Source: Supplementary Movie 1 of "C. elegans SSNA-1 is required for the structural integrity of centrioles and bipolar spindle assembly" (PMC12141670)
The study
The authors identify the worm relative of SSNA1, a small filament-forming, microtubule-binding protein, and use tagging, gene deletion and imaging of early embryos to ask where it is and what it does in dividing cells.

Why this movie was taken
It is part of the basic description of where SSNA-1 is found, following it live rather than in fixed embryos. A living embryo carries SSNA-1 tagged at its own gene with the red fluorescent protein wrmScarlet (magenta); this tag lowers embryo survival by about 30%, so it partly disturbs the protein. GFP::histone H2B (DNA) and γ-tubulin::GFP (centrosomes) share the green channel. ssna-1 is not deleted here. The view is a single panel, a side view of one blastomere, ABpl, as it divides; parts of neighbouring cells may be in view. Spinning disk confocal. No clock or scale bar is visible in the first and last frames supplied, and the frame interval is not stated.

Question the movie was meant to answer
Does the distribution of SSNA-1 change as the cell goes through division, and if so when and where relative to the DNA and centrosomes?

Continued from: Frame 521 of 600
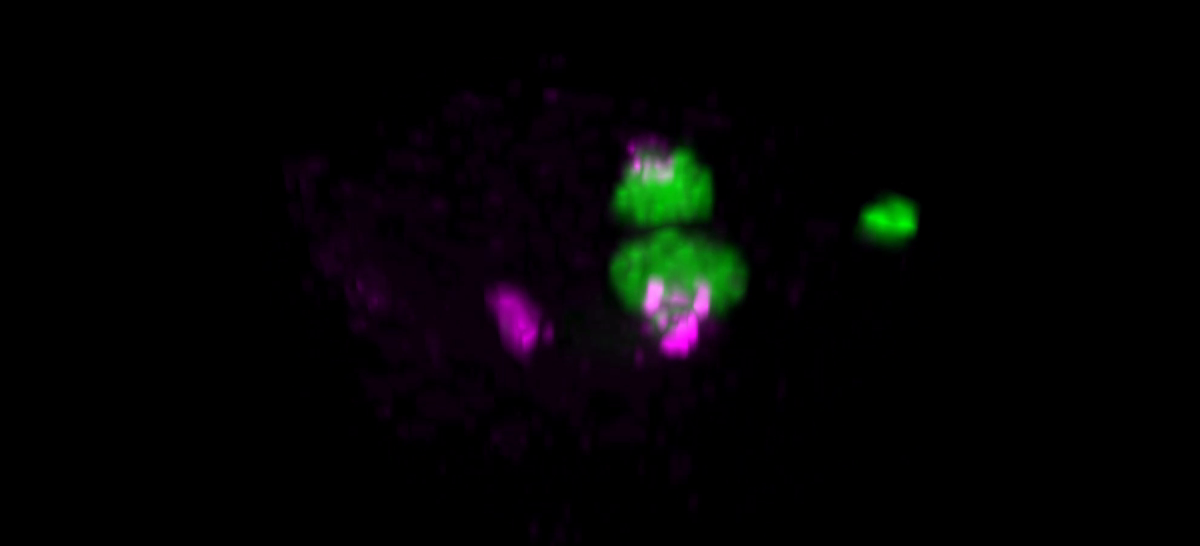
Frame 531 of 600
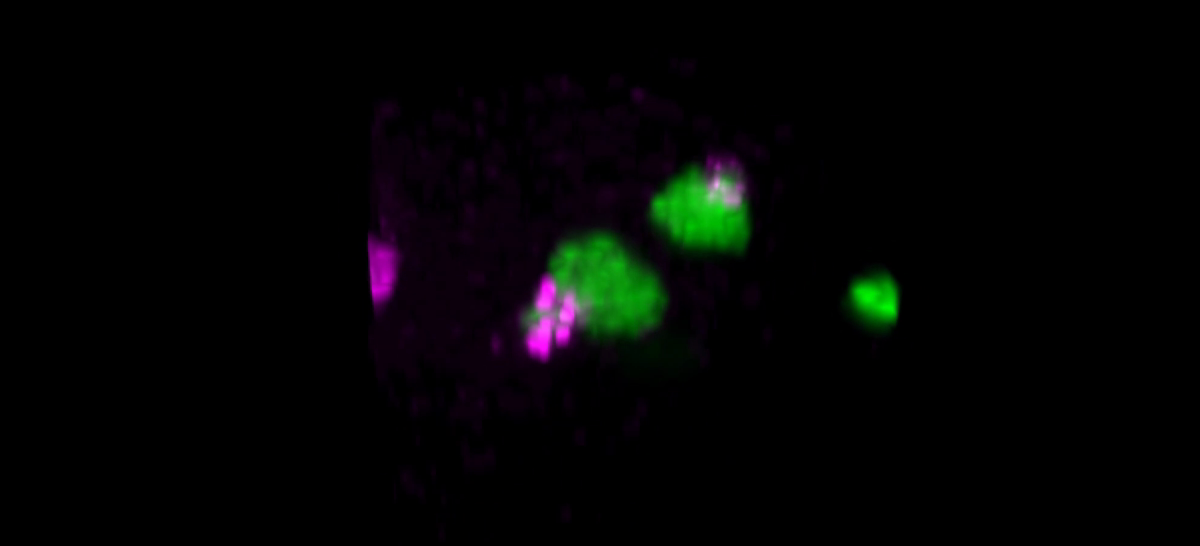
ABpl remains at the same telophase moment: its nuclei keep their grain and its SSNA-1 pieces keep their brightness while the volume is turned, so the reopening gap between the daughters is projection, not movement.

The richer centrosome now stands mostly clear of its nucleus, so it lies beside the nuclear surface and much of the earlier overlap was projection. Its SSNA-1 separates into two roughly parallel rows of chunky pieces, and the large mass I described as an outer cap now falls at the end of one row. Faint GFP, probably remaining γ-tubulin, shows between the rows and beyond them on the side away from the nucleus. The shell is therefore open there, as expected if SSNA-1 forms separate clusters around a disassembling matrix. The poorer pole still carries only weak pieces around its γ-tubulin.

The neighbour's SSNA-1 patch and the compact histone mass are both cut off at the volume's edge, so the latter's small size is weaker evidence for a polar body than I implied.

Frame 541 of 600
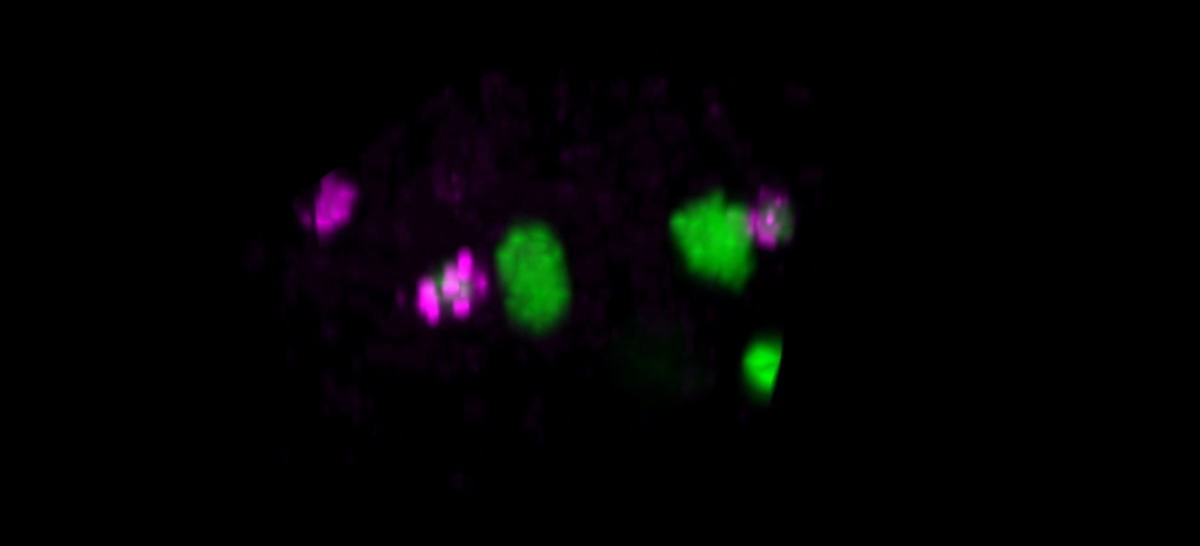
ABpl is still held at the same telophase moment while the volume turns: its histone grain and SSNA-1 pieces persist, so the daughters' apparent separation is not movement. This angle shows the division nearly side-on, with each centrosome on its daughter's outer face; the richer one stands clear of its chromatin, while the poorer one's SSNA-1 still touches it in projection. The richer centrosome's daughter nucleus is an oval set across the division axis, a shape probably inherited from its anaphase plate. A gap separates it from the SSNA-1 cluster, although histone marks chromatin rather than the nuclear envelope.

At that centrosome, one large SSNA-1 piece lies outermost, separated by faint γ-tubulin from several pieces nearer the nucleus, with a weaker piece facing it. The two rows, and the outer opening I inferred from them, were therefore products of viewing angle. The poorer centrosome now shows a small, dim ring of SSNA-1 around γ-tubulin, with a spot inside. Both centrosomes thus appear to share a peripheral arrangement, differing mainly in SSNA-1 amount and piece size.

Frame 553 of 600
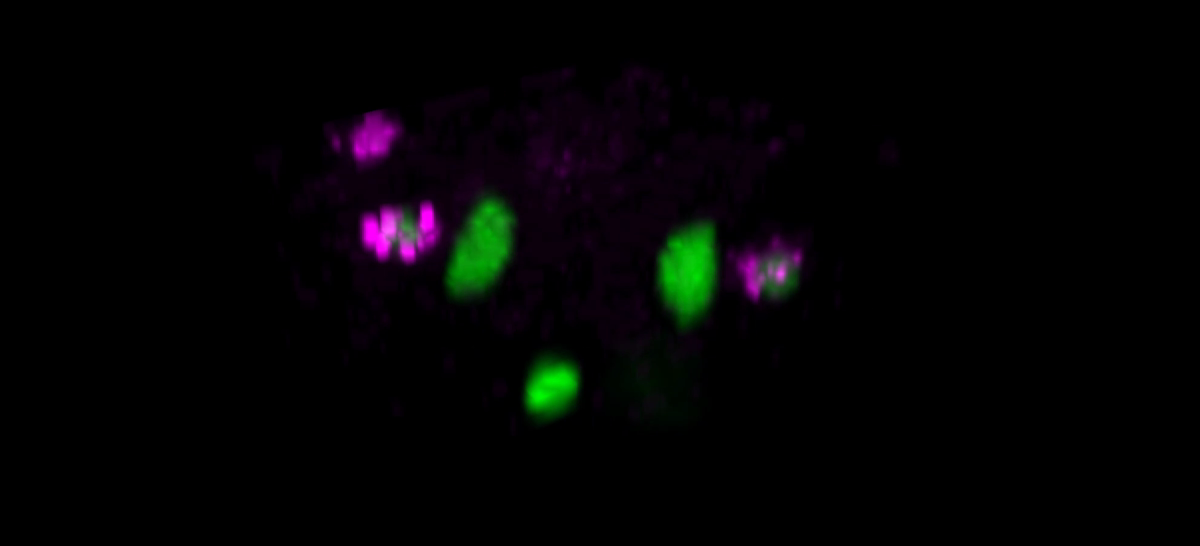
ABpl remains at the same telophase moment while the volume turns: its histone grain and SSNA-1 pieces keep their arrangement, so the daughters' tilting is not movement. Both centrosomes now stand clear of their chromatin, including the poorer one, whose earlier contact was projection. Each daughter's histone looks narrow along the division axis, probably retaining the flattened anaphase shape.

The SSNA-1 shells look lopsided. At the richer pole, large pieces pile up on the outer side, and the γ-tubulin remnant sits mainly among the pieces nearer the nucleus. At the poorer pole, SSNA-1 favours the nuclear side of a rounder γ-tubulin mass and also has spots within it. The two poles thus share no obvious polarity, which favours uneven breakup or capture of clusters over a fixed shell.

The compact histone mass is now uncut, smaller than the nuclei and without SSNA-1 beside it, so a polar body regains support, though this is not proof.

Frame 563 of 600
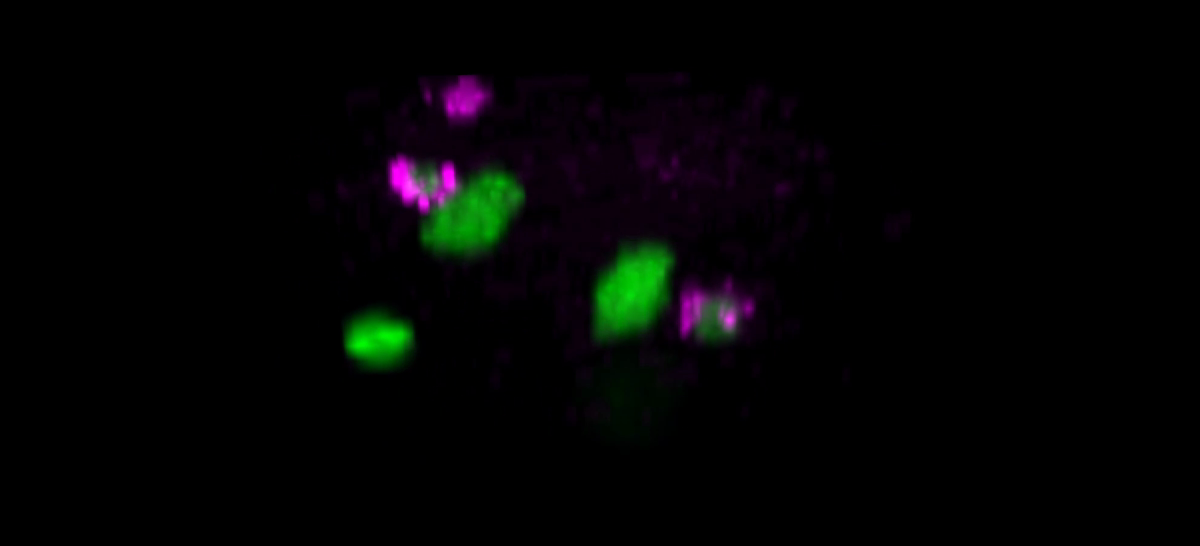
ABpl remains at the same telophase moment while the volume turns: its SSNA-1 pieces and histone grain persist, so the richer centrosome's renewed overlap with its nucleus is projection, not migration. That nucleus looks broader from this angle, as expected of a chromatin plate flattened along the division axis and now seen more obliquely.

At the richer pole, SSNA-1 forms a cup around the γ-tubulin remnant, with large pieces on the outer side, one strong piece facing them and smaller ones bridging one edge. At the poorer pole, weak pieces border a rounder γ-tubulin mass, and the bright inner spot now falls toward its outer side, so my suggestion that it is central, perhaps near the centrioles, is less secure. Both shells have gaps, supporting separate clusters around the matrix.

The compact histone mass swings far across relative to both daughters, so it lies at a very different depth. Its bright internal bands indicate condensed chromatin, compatible with a polar body.

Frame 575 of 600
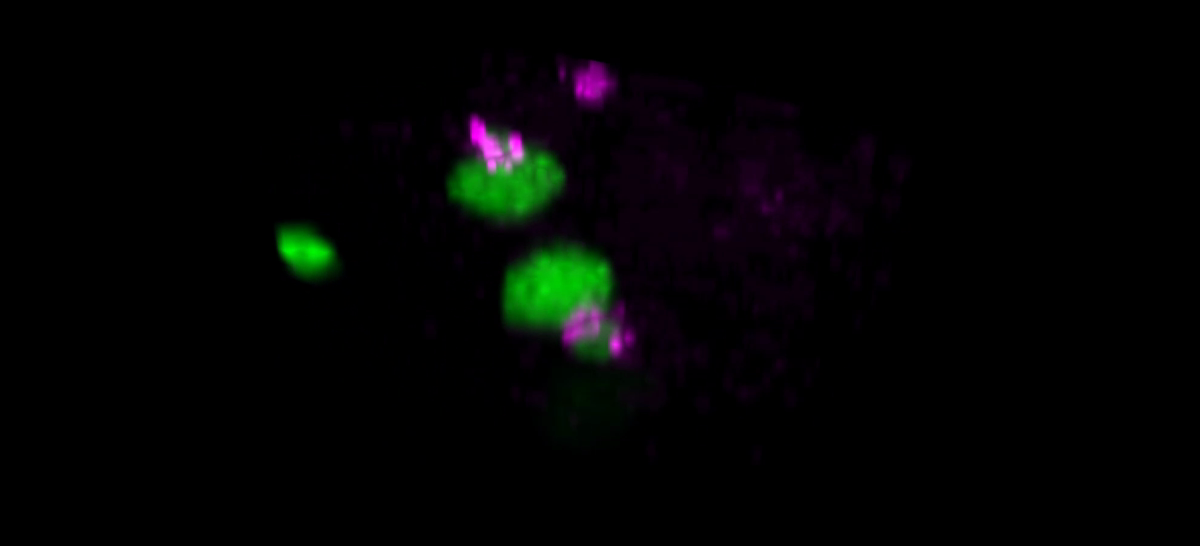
ABpl remains at the same telophase moment while the volume turns: its SSNA-1 pieces and histone grain persist, so the narrowing gap between daughters and the centrosomes' renewed overlap with their nuclei are projection.

At the richer pole, the large outer SSNA-1 mass narrows into a slanted row of pieces, so it is probably a thin, curved patch seen edge-on rather than a solid lump. With the strong piece opposite and smaller ones joining them on the nuclear side, it forms an open cup around faint γ-tubulin. At the poorer pole, SSNA-1 on the nuclear side opens into a small loop, and the bright spot falls at the outer margin of the γ-tubulin mass. That spot therefore probably belongs to the peripheral clusters, contrary to my idea that it marked the centrioles. Both centrosomes still fit gapped SSNA-1 coats around residual matrix.

The poorer pole's nucleus has a straight side, perhaps cut by the volume's edge, making its flattened shape less secure evidence.

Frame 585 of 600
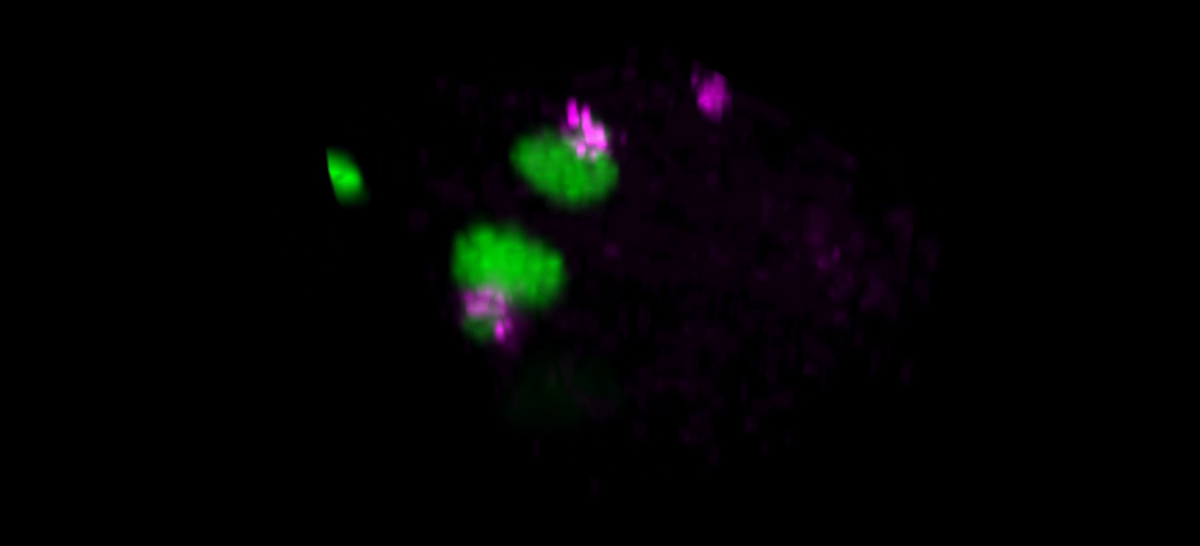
ABpl remains at the same telophase moment while the volume turns: its histone grain and SSNA-1 pieces persist, and the daughters swing about each other with little change in spacing, so the tilt of the division axis is not movement.

At the richer pole, the outer SSNA-1 row separates into parallel upright pieces, while the strong piece opposite now overlaps their base. The open cup therefore closes only in projection, and the row looks like several discrete clusters rather than one continuous patch. Their shared elongation is probably depth blur, not evidence of aligned filaments. Faint GFP persists beside the inner pieces, consistent with residual γ-tubulin. At the poorer pole, the small loop flattens into a weak band between chromatin and the γ-tubulin mass, and the bright spot stays at the mass's margin, further supporting a peripheral position.

Both nuclei now appear as ovals lying across the division axis, which restores some support for shapes inherited from the anaphase plates, although one may still be clipped.

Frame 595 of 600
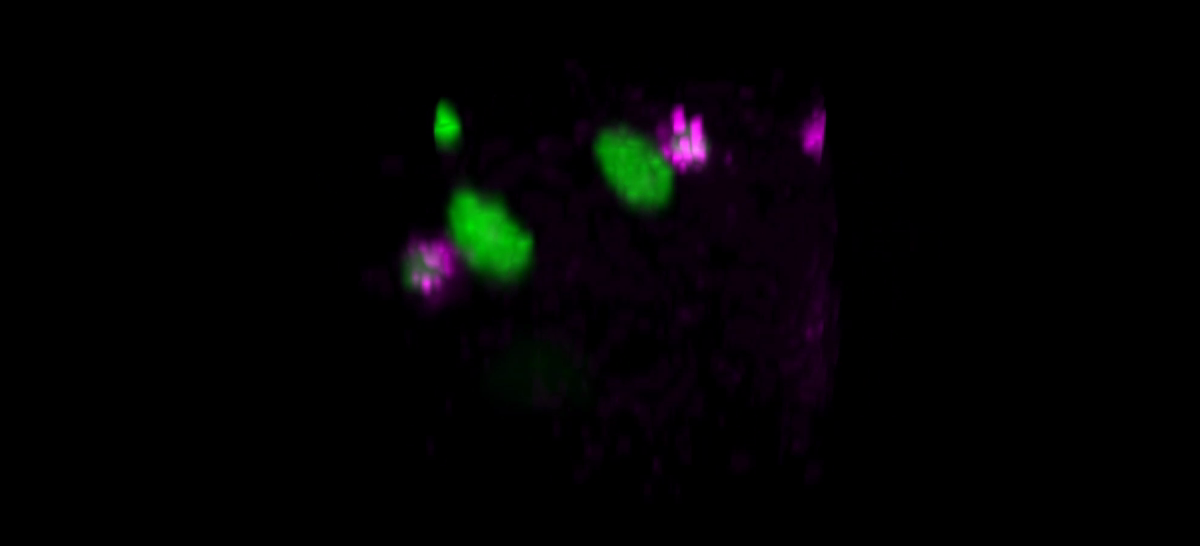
ABpl remains at the same telophase moment while the volume turns: its histone grain and SSNA-1 pieces persist, so the daughters' apparent separation and the centrosomes' emergence from the nuclei are projection. This view lies closer to side-on. Both nuclei narrow into roughly parallel ovals set across the division axis, with a centrosome on each outer face, which strengthens the case for a shape inherited from the anaphase plates.

At the poorer pole, the weak SSNA-1 band opens into a patchy cluster of several pieces over much of the γ-tubulin mass, leaving GFP exposed mainly on its outer side. My description of only a few pieces there was therefore too strong; the poles probably differ more in piece brightness and size than in number. At the richer pole, two tall pieces stand above smaller ones, with paler spots between them where residual γ-tubulin probably overlaps. Their unchanged upright stretch while the nuclei turn, shared by the neighbour's patch, still suggests depth blur rather than aligned filaments.

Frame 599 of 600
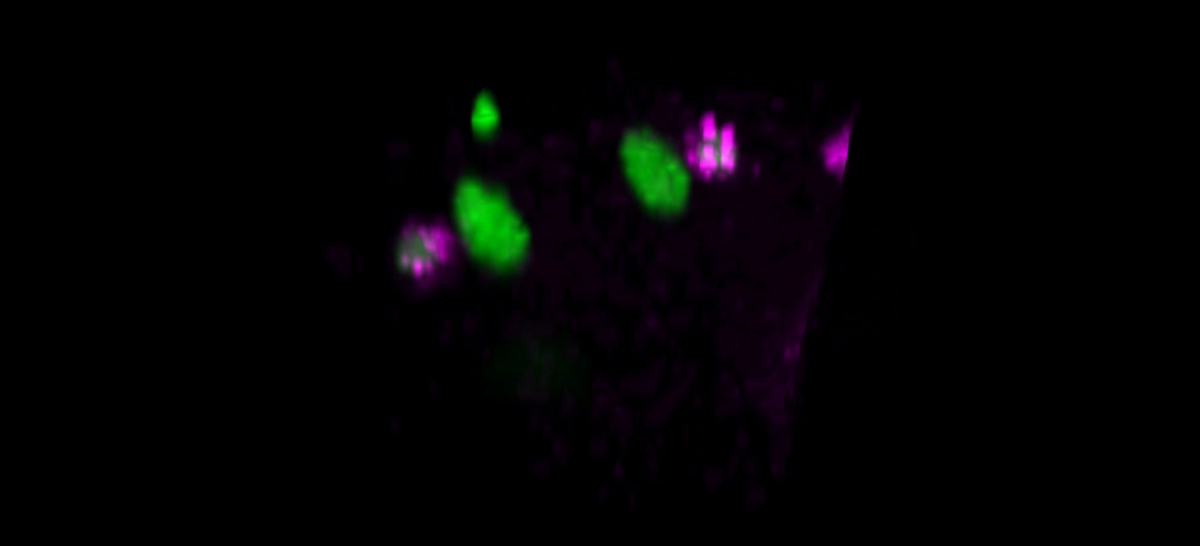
ABpl remains at the same telophase moment as the volume completes a full turn, bringing the view almost back to where it began: its histone grain and SSNA-1 pieces persist, so the nuclei's slight narrowing is a change of view. The nearly parallel ovals, with a centrosome on each outer face, still fit chromatin shaped by the anaphase plates. At the richer pole, thin lines of GFP now show in the gaps between SSNA-1 pieces, supporting separate clusters lodged around and among residual γ-tubulin. At the poorer pole, SSNA-1 still lies mainly toward the nucleus, leaving γ-tubulin more exposed on the outer side.

Across the movie, SSNA-1 does change with the cycle: scattered puncta over ABpl's interphase nucleus gather at the poles in prophase and stay with the centrosomes through anaphase. Their signal at both poles rises after metaphase, and they coarsen into gapped shells in early telophase. The recording stops before these disperse; only the first exiting cell showed that. The partly impairing tag may exaggerate the clumping.

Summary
The centrosomes organise the spindle and are remodelled each cycle, and SSNA-1 is regrouped with them. The movie holds 17 recorded time points, the last from frame 468; times are frame numbers, because the real interval is not stated. A cell leaving mitosis, probably ABp producing ABpl, carries a ragged SSNA-1 cluster around γ-tubulin (1–17). The γ-tubulin core fades and breaks into specks, while SSNA-1 loosens into puncta (by 101) that spread over the re-formed nucleus (from 108). A GFP spot, probably a centrosome, then moves around the nucleus to the opposite end (about 122–251). As chromatin condenses, the puncta become fewer and coarser, and SSNA-1 collects around two poles that gain γ-tubulin (251–319). It stays there through prometaphase (401), metaphase and anaphase (by 439), then forms coarse, gapped shells as the chromatin starts to decondense (468). From 484 this last moment is turned once through a full circle, which shows separate SSNA-1 pieces around and among residual γ-tubulin. A second cell goes from prophase through telophase (17–251) with a compact SSNA-1 focus inside a γ-tubulin body. Microtubule transport and matrix breakup are likely drivers, but neither is shown directly.

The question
Yes, SSNA-1's distribution changes through division; the movie answers when and where fairly clearly, but not how. Puncta lie scattered over the interphase nucleus (108–169), gather at the poles in prophase (251–319), stay there from prometaphase through anaphase (401–439), and coarsen into shells around γ-tubulin in early telophase (from 468). In projection, polar SSNA-1 roughly doubles from metaphase to this last moment, so no later decline is captured. None is obvious on chromosomes or between the separating sets, though faint SSNA-1 lies within one half-spindle. Wide dispersal is seen only after the earlier division (78–169), because the recording stops in ABpl's early telophase. The answer is partial because there is no clock, ABpl's identity is inferred, GFP is shared, and the tag impairs SSNA-1. Diffuse SSNA-1 signal falls by about 85% over the recording, probably largely through bleaching, so the loss of small puncta is less certain than the gathering of bright ones.

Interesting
First, ABpl's poles carry unequal SSNA-1 from prophase onward, yet the SSNA-1-poorer pole has more γ-tubulin signal until anaphase, about twice as much in late prophase. Viewing angle or depth is therefore an unlikely cause, and SSNA-1 amount does not simply follow matrix size. Centriole age or chance capture of puncta could explain it. I am confident of the difference here, but not of its cause or generality. Photoconverting a centriole protein to mark the older pole in many embryos would test it.

Second, SSNA-1 outlasts the γ-tubulin core as the matrix is dismantled (101), so its assemblies may persist independently and be reused in the next cycle. Worm γ-tubulin complexes are known to rupture into packets at this stage (PMC6684319). I am confident of the order and unsure about reuse. Photoconverted SSNA-1 could test reuse; depleting γ-tubulin or the matrix protein SPD-5 could test independence.

Third, the second cell keeps a compact focus through division and forms no ragged shell, suggesting regulation by lineage. It may be EMS, which divides after ABp (PMC6684319). Confidence is low: one cell, one visible pole, perhaps at poor depth. Lineage-traced imaging with a less disruptive tag would test it.

